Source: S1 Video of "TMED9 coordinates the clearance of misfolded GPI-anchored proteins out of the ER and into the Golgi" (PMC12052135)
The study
The authors use cultured normal rat kidney (NRK) cells to ask how cells handle misfolded GPI-anchored proteins in the early secretory pathway, and whether the p24-family membrane protein TMED9 has a part in it. Their main test protein is YFP-PrP*, a prion protein with a C179A mutation that removes its only disulfide bond, so it misfolds.

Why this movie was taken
It follows the test protein and TMED9 in the same living cell after adding thapsigargin (TG), a chemical that causes ER stress. The cells stably express YFP-PrP* and were co-transfected with CER-TMED9 and FusRed-SiT. Rows from top to bottom: YFP-PrP* (yellow), Cerulean-tagged TMED9 (cyan), FusionRed-SiT, a Golgi marker (red), and the merge of all three. The left column is the wider view; the right column magnifies the region boxed in the merge. Spinning disk confocal, live at 37°C. One image every 5 min, starting after TG was added; the printed clock runs from 0 to 105 min. Scale bar 10 µm.

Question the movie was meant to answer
After TG is added, does the distribution of YFP-PrP* or of CER-TMED9 change relative to the Golgi marker, and if so, when?

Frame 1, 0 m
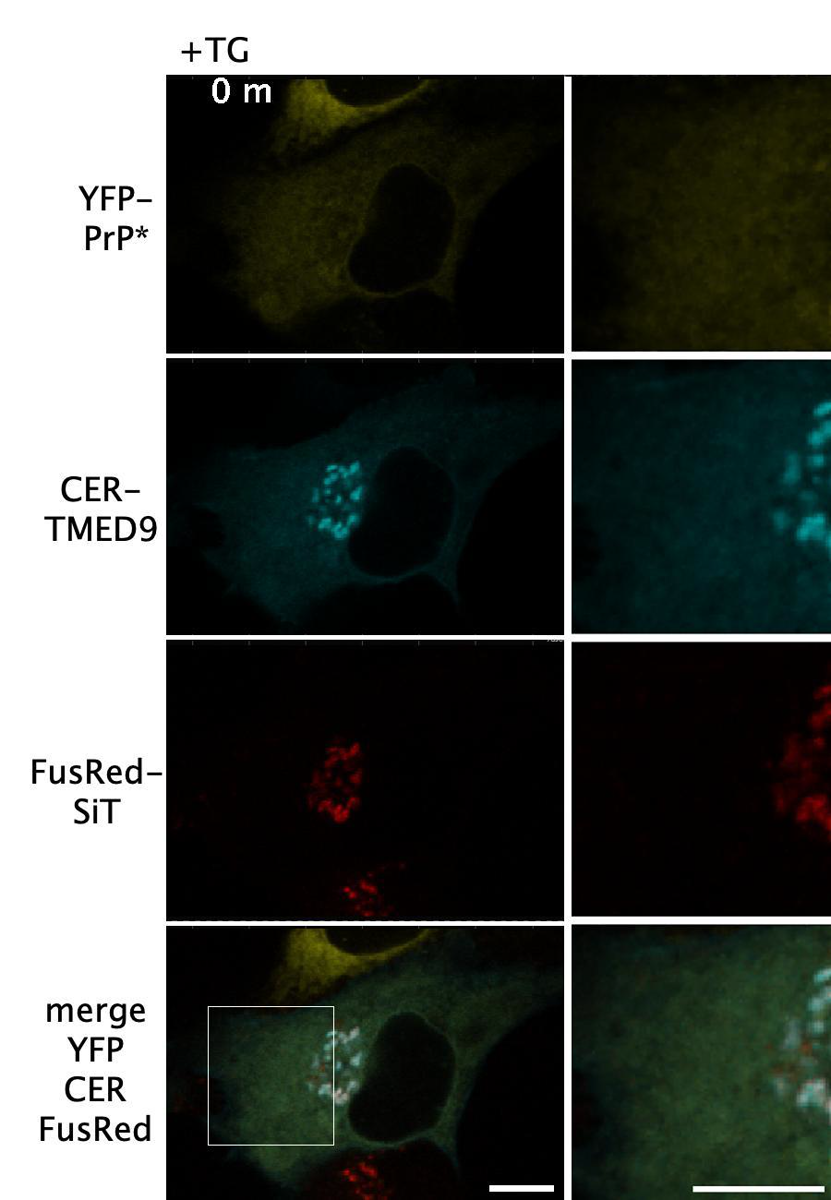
The secretory pathway of this NRK cell is still close to its resting arrangement, with the misfolded protein held in the ER and TMED9 spread between ER and Golgi. YFP-PrP* fills the cytoplasm as a fine haze and faintly outlines the nucleus, as expected for ER continuous with the nuclear envelope, and it is no brighter than this haze where FusRed-SiT, a Golgi-resident enzyme fusion, marks the cluster beside the nucleus. CER-TMED9 is concentrated in that same cluster, with a weaker ER-like pool and nuclear rim. The TMED9 and SiT patterns match closely across the cluster; small mismatches in the magnified view are near the limit of resolution and channel alignment, so different Golgi subregions cannot be claimed from them.

From other work, p24 proteins cycle between ER and Golgi in COPII and COPI vesicles and help export GPI-anchored cargo. Misfolded PrP* is mostly retained in the ER, but acute ER stress can release it through the Golgi to the cell surface and then to lysosomes (PMC6541436). Thapsigargin blocks the SERCA pump, so calcium leaks out of the ER and calcium-dependent chaperones are compromised.

The experiment asks whether PrP* then leaves the ER, and whether TMED9 moves with it, before it, or not at all. At time zero neither shows an obvious stress response, though no pre-drug frame is available for comparison.

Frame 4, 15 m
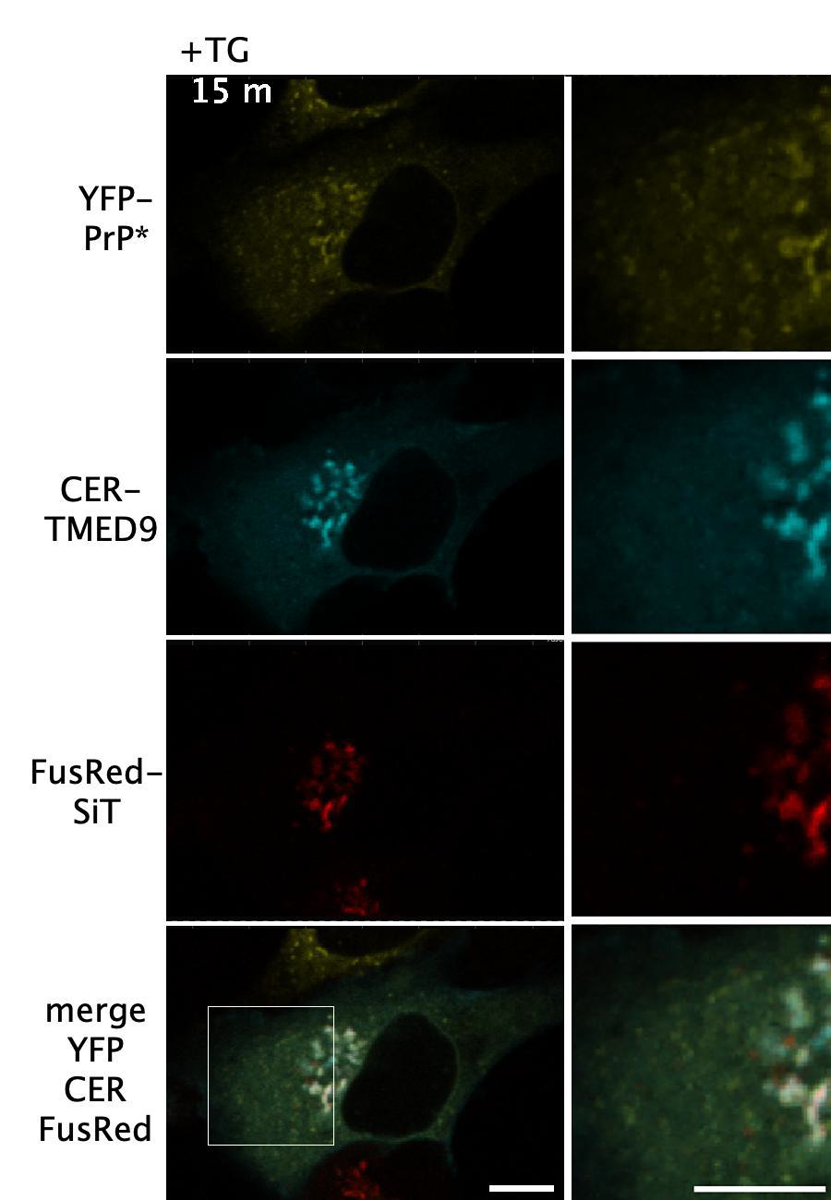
The cell has begun releasing misfolded PrP* from the ER into the early secretory pathway. In this cell YFP-PrP* stays a nearly even haze through 10 min, when the Golgi is only just brighter than before. By 15 min PrP* gathers into many small puncta across the cytoplasm and a branched structure beside the nucleus that follows the SiT-marked Golgi, about twice as bright as at the start. The puncta are probably ER exit sites or ER-Golgi intermediates. Aggregates could look similar, but simultaneous Golgi filling favours export. The remaining haze and nuclear rim show that much PrP* is still in the ER.

Such a rapid switch suggests that existing retention and export machinery responded, rather than new UPR gene expression. In other work thapsigargin still released PrP* after 16 h of blocked protein synthesis, and release went with dissociation from the chaperone calnexin (PMC10499038).

CER-TMED9 remains mainly in the Golgi, but it is not wholly absent from the PrP* puncta: averaged over them it stands about 9% above its surroundings, more at the brighter ones, compared with about 5% at the faint PrP* texture seen earlier. This weak overlap fits TMED9 cycling through exit sites or intermediates, though no single punctum shows it clearly.

A neighbouring PrP* cell without detectable CER-TMED9 responds sooner, with clear puncta already at 10 min, so the response does not seem to require the tagged protein and cells differ in onset.

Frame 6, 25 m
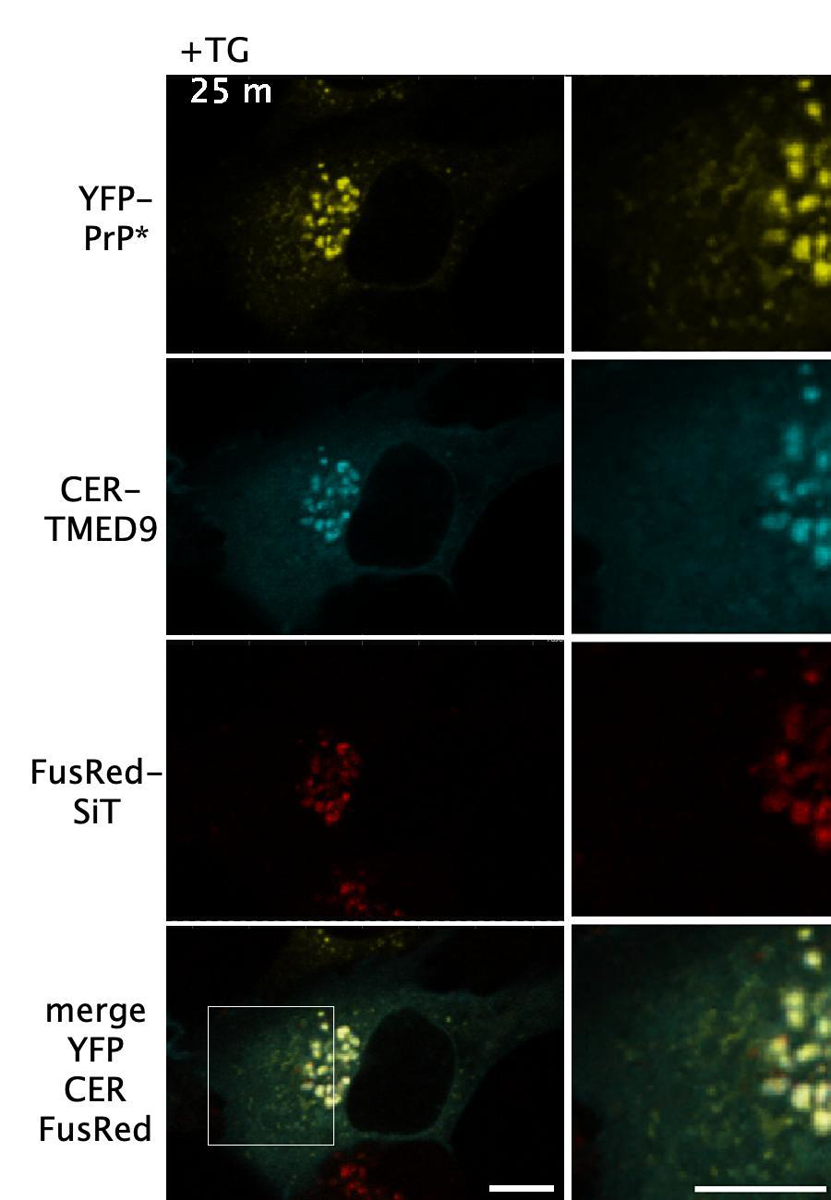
The cell is now moving most of its visible misfolded PrP* from the ER into the Golgi. At 20 min the YFP-PrP* puncta stand out more sharply as the haze thins. By 25 min the haze and nuclear rim are much weaker, and the SiT-marked Golgi has become by far the brightest PrP* compartment. Loss from the ER alongside gain in the Golgi supports export over aggregation in place, and argues that the earlier puncta were mainly transport intermediates. The fainter dots and short, wavy threads now seen near the Golgi could be tubular carriers or remaining ER; their direction of travel cannot be read at 5-min spacing.

CER-TMED9 keeps its Golgi concentration and diffuse pool, so PrP* has come to TMED9's main location without TMED9 visibly relocating. Overlap alone does not show binding.

The Golgi itself changes from branched elements to rounder, separate ones in all three channels, perhaps swelling under the cargo load or responding to disturbed calcium.

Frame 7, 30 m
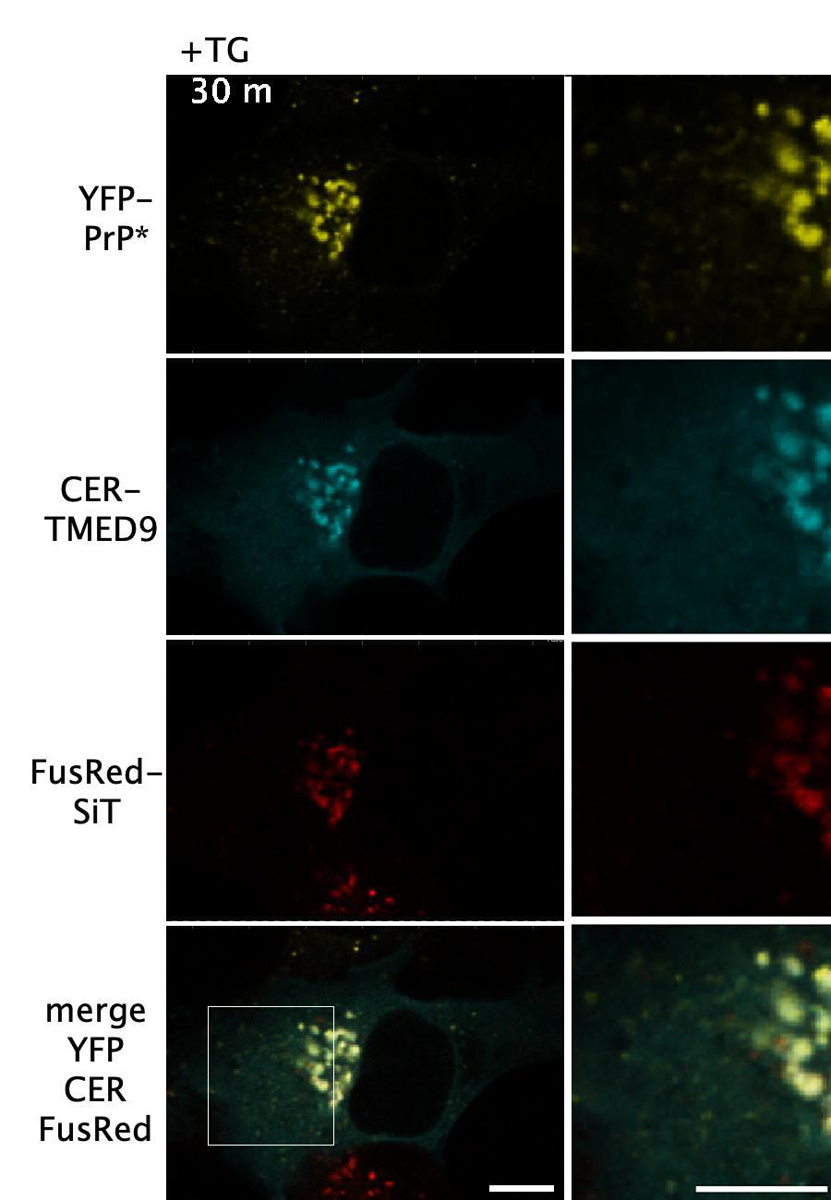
The cell has nearly finished clearing visible PrP* from its ER, and the Golgi is now the main holding compartment, with about three quarters of the signal in this section. The YFP-PrP* nuclear rim, still traceable at 25 min, is almost gone, and the wavy threads beside the Golgi have mostly given way to sparse, separate dots. CER-TMED9 still outlines the nucleus, so the ER remains in focus and PrP* has left it selectively. Bleaching alone is unlikely, because Golgi PrP* stays bright.

The Golgi does not brighten further although the haze roughly halves in these 5 min. PrP* may therefore already be leaving the Golgi about as fast as it arrives, unless some has moved to Golgi or carriers outside this optical section. The threads' disappearance fits either late carriers reaching the Golgi or the last PrP*-containing ER emptying. The remaining dots could be stragglers arriving or the first carriers leaving; their weak average overlap with TMED9 leans toward arrival for some, but still frames 5 min apart cannot separate these.

CER-TMED9 again holds both its Golgi and diffuse pools, so it is not carried out of the ER wholesale with PrP*, as expected if p24 proteins are recycled. The Golgi elements remain rounded and clustered.

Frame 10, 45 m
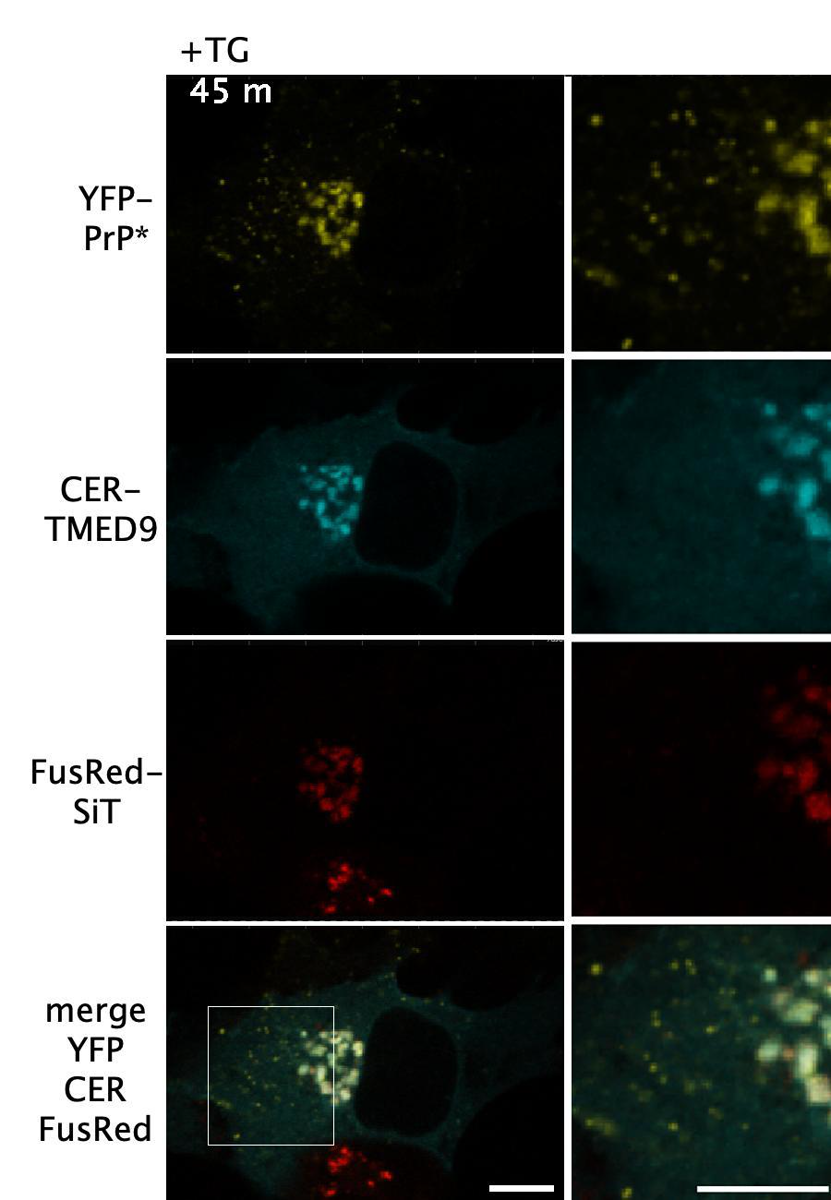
The cell has probably started sending PrP* onward from the Golgi. Between 30 and 45 min, small YFP-PrP* puncta become brighter and more distinct, and several now lie far out toward the cell edge. The ER, already almost empty of visible PrP*, is an unlikely source for so many, so the balance shifts from late arrivals toward post-Golgi carriers or endosomes. The Golgi holds its level to 35 min and then dims for PrP*, by about a quarter from 30 min, while TMED9 and SiT stay steady, as expected if export now exceeds arrival.

The weak TMED9 overlap at PrP* puncta persists to 40 min but has largely gone by 45 min, although the puncta are then brighter. This fits a change from carriers entering the Golgi to carriers leaving it, with most TMED9 retained or recycled. In other work PrP* reaches the surface still bound to ER chaperones and cargo receptors (PMC6541436), so a small TMED9 share below detection could travel with it.

No PrP* outline appears at the plasma membrane. In other work misfolded PrP reaches the surface briefly before endocytosis to lysosomes; a thinly spread surface pool could escape detection here, and these frames cannot tell outbound carriers from internalized PrP*.

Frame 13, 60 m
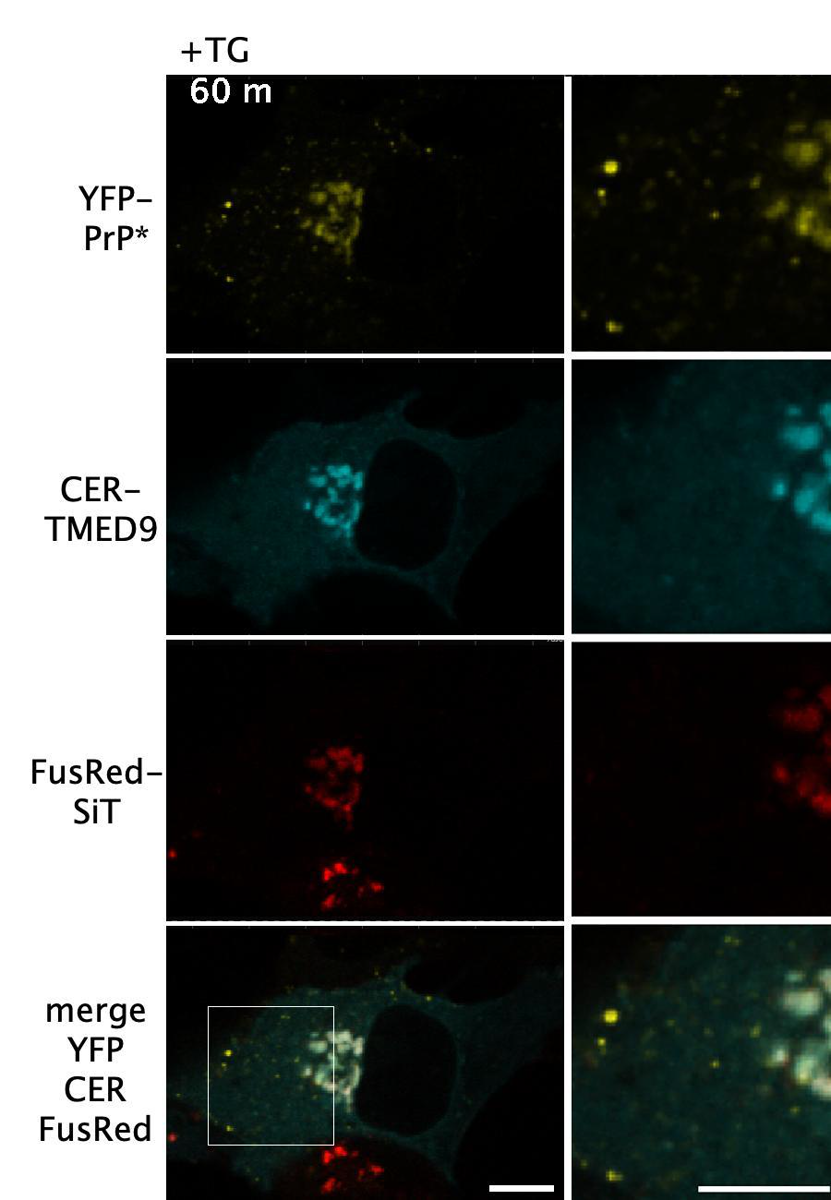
The cell is now emptying its Golgi of misfolded PrP*, and some of the released protein is probably collecting in endosomes. Golgi YFP-PrP* declines steadily, to about half its peak by 60 min, while CER-TMED9 and FusRed-SiT stay as bright as before in the same elements, so the merged Golgi shifts toward TMED9. With no visible ER pool left to resupply it, export should exceed arrival. The steady SiT and TMED9 signals rule out a simple focus loss; YFP bleaching may add to the dimming.

The peripheral PrP* population also changes: many similar small puncta give way to fainter ones plus a few much brighter spots. A short row of puncta near the cell edge at 55 min is followed at 60 min by one bright spot with a smaller neighbour. Fusion of endosomes, or clustering below the resolution limit, would explain this better than fresh single carriers, but identity cannot be tracked across 5 min and no endosome or lysosome marker is present.

These bright spots lack obvious TMED9 or SiT, which strengthens the earlier reading that PrP* leaves the Golgi without a visible share of TMED9.

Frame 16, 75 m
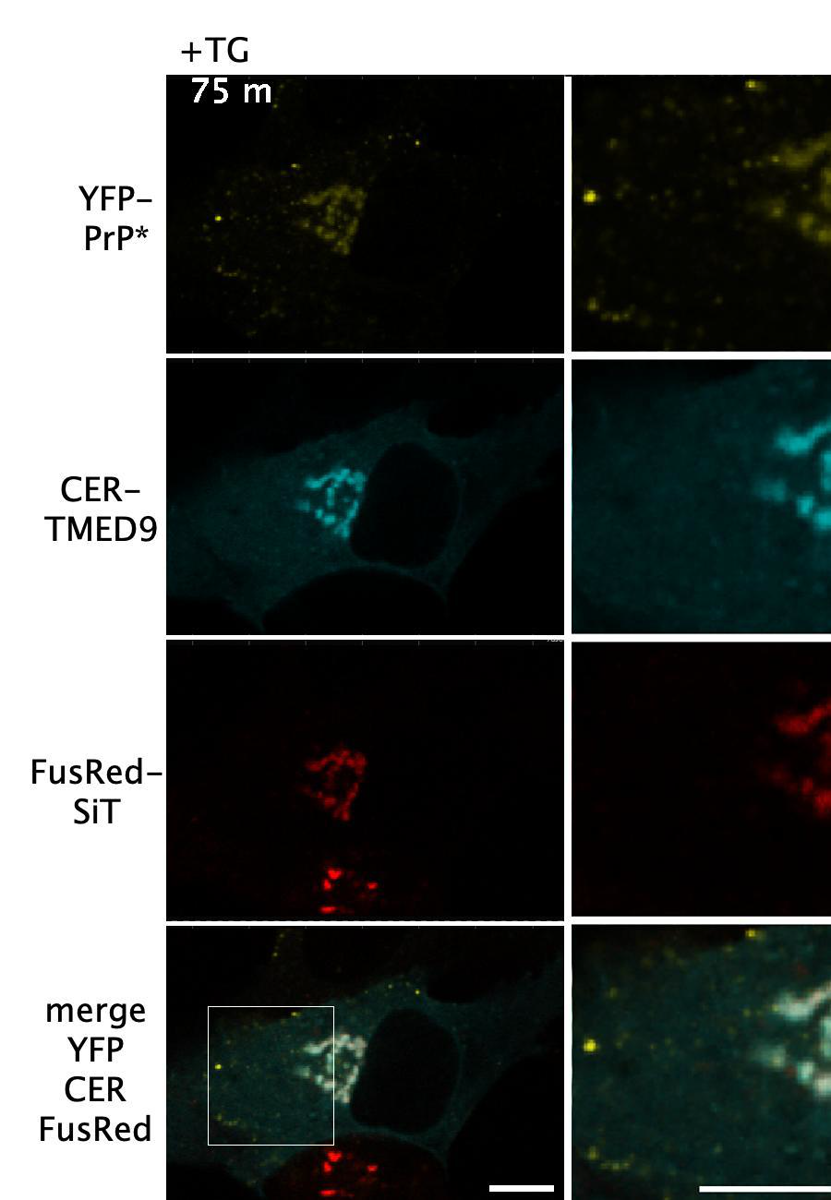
The cell goes on draining misfolded PrP* from its Golgi, slowly and without a new burst. Golgi YFP-PrP* fades a little further in each frame, while CER-TMED9 stays bright in the same elements and keeps its diffuse pool. TMED9 therefore does not leave with the cargo in any visible amount, although some bleaching of YFP could add to the fade.

The Golgi also changes shape. Its rounded, separate elements become longer and more connected by 70 to 75 min in both TMED9 and SiT, so the membranes themselves are rearranging. Relief from the cargo load could allow this, as could adaptation to disturbed calcium; a small focus shift might contribute.

One bright PrP* spot persists near the cell edge, and its smaller neighbour draws close and is no longer separate by 75 min, consistent with endosome clustering or fusion. The other bright spot fades, and a row of small puncta lies near its place at 75 min, which weakens the earlier fusion reading there. No TMED9 marks these puncta.

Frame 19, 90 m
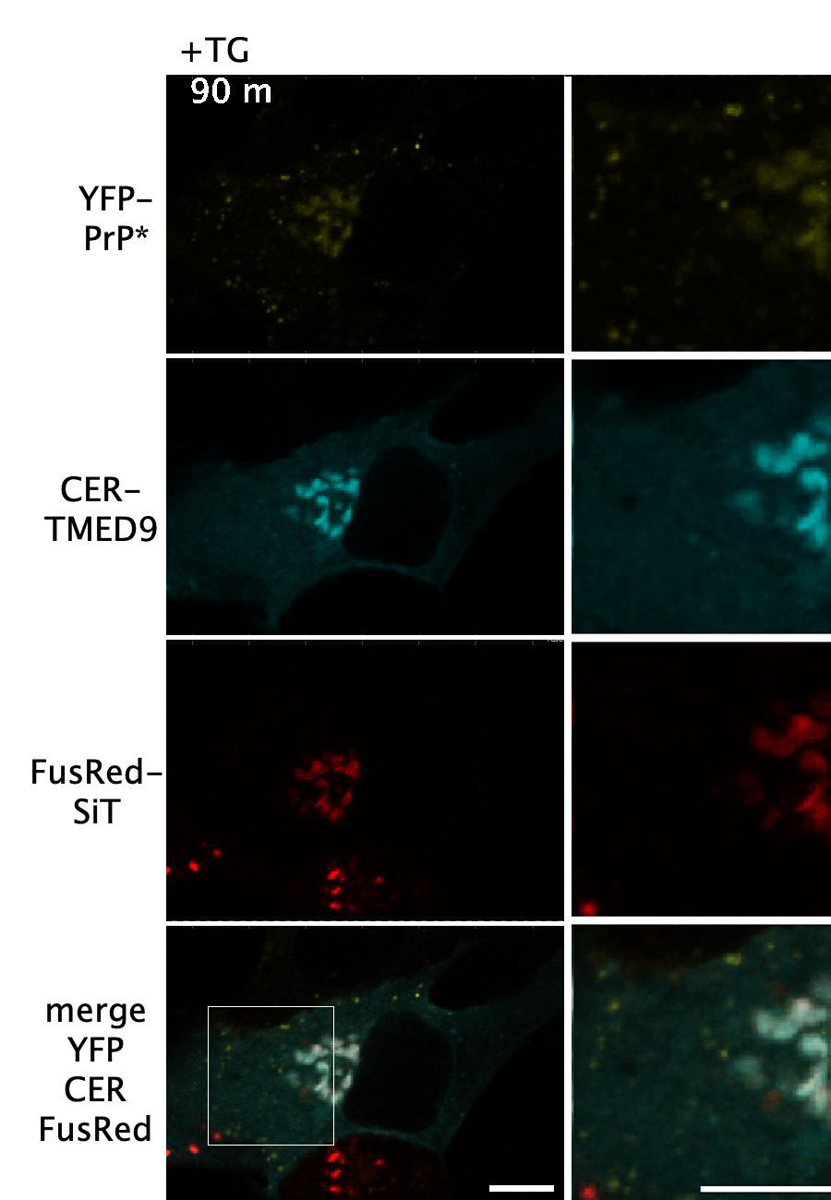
The cell still holds a dwindling pool of misfolded PrP* in its Golgi, with the rest in scattered small compartments. Golgi YFP-PrP* fades slowly through 90 min, while CER-TMED9 stays bright in the same SiT-marked elements and keeps its diffuse pool, so the two proteins remain separated after export. No PrP*-filled ER returns.

The bright PrP* spot near the cell edge is gone by 80 min, and by 90 min many dim puncta occupy that region. It may have moved out of the focal plane or dispersed; acid quenching or degradation of YFP in lysosomes is also possible, but no marker tests this. Other bright puncta persist along the opposite margin, near the nucleus, so the loss is local.

The linked Golgi elements persist to 85 min and become thicker and rounder again by 90 min in both TMED9 and SiT. Because cargo kept falling, the earlier idea that relief from load reshaped them now looks weaker; ongoing remodelling or focus drift fits better.

A few SiT spots lie in dim cytoplasm beside the cell. One was already there at about 50 min, and two or three are visible by 85 to 90 min. The brighter ones carry weak TMED9 but no clear PrP*, so they are probably Golgi elements of an adjoining, weakly expressing cell moving into view, not SiT shed from this Golgi.

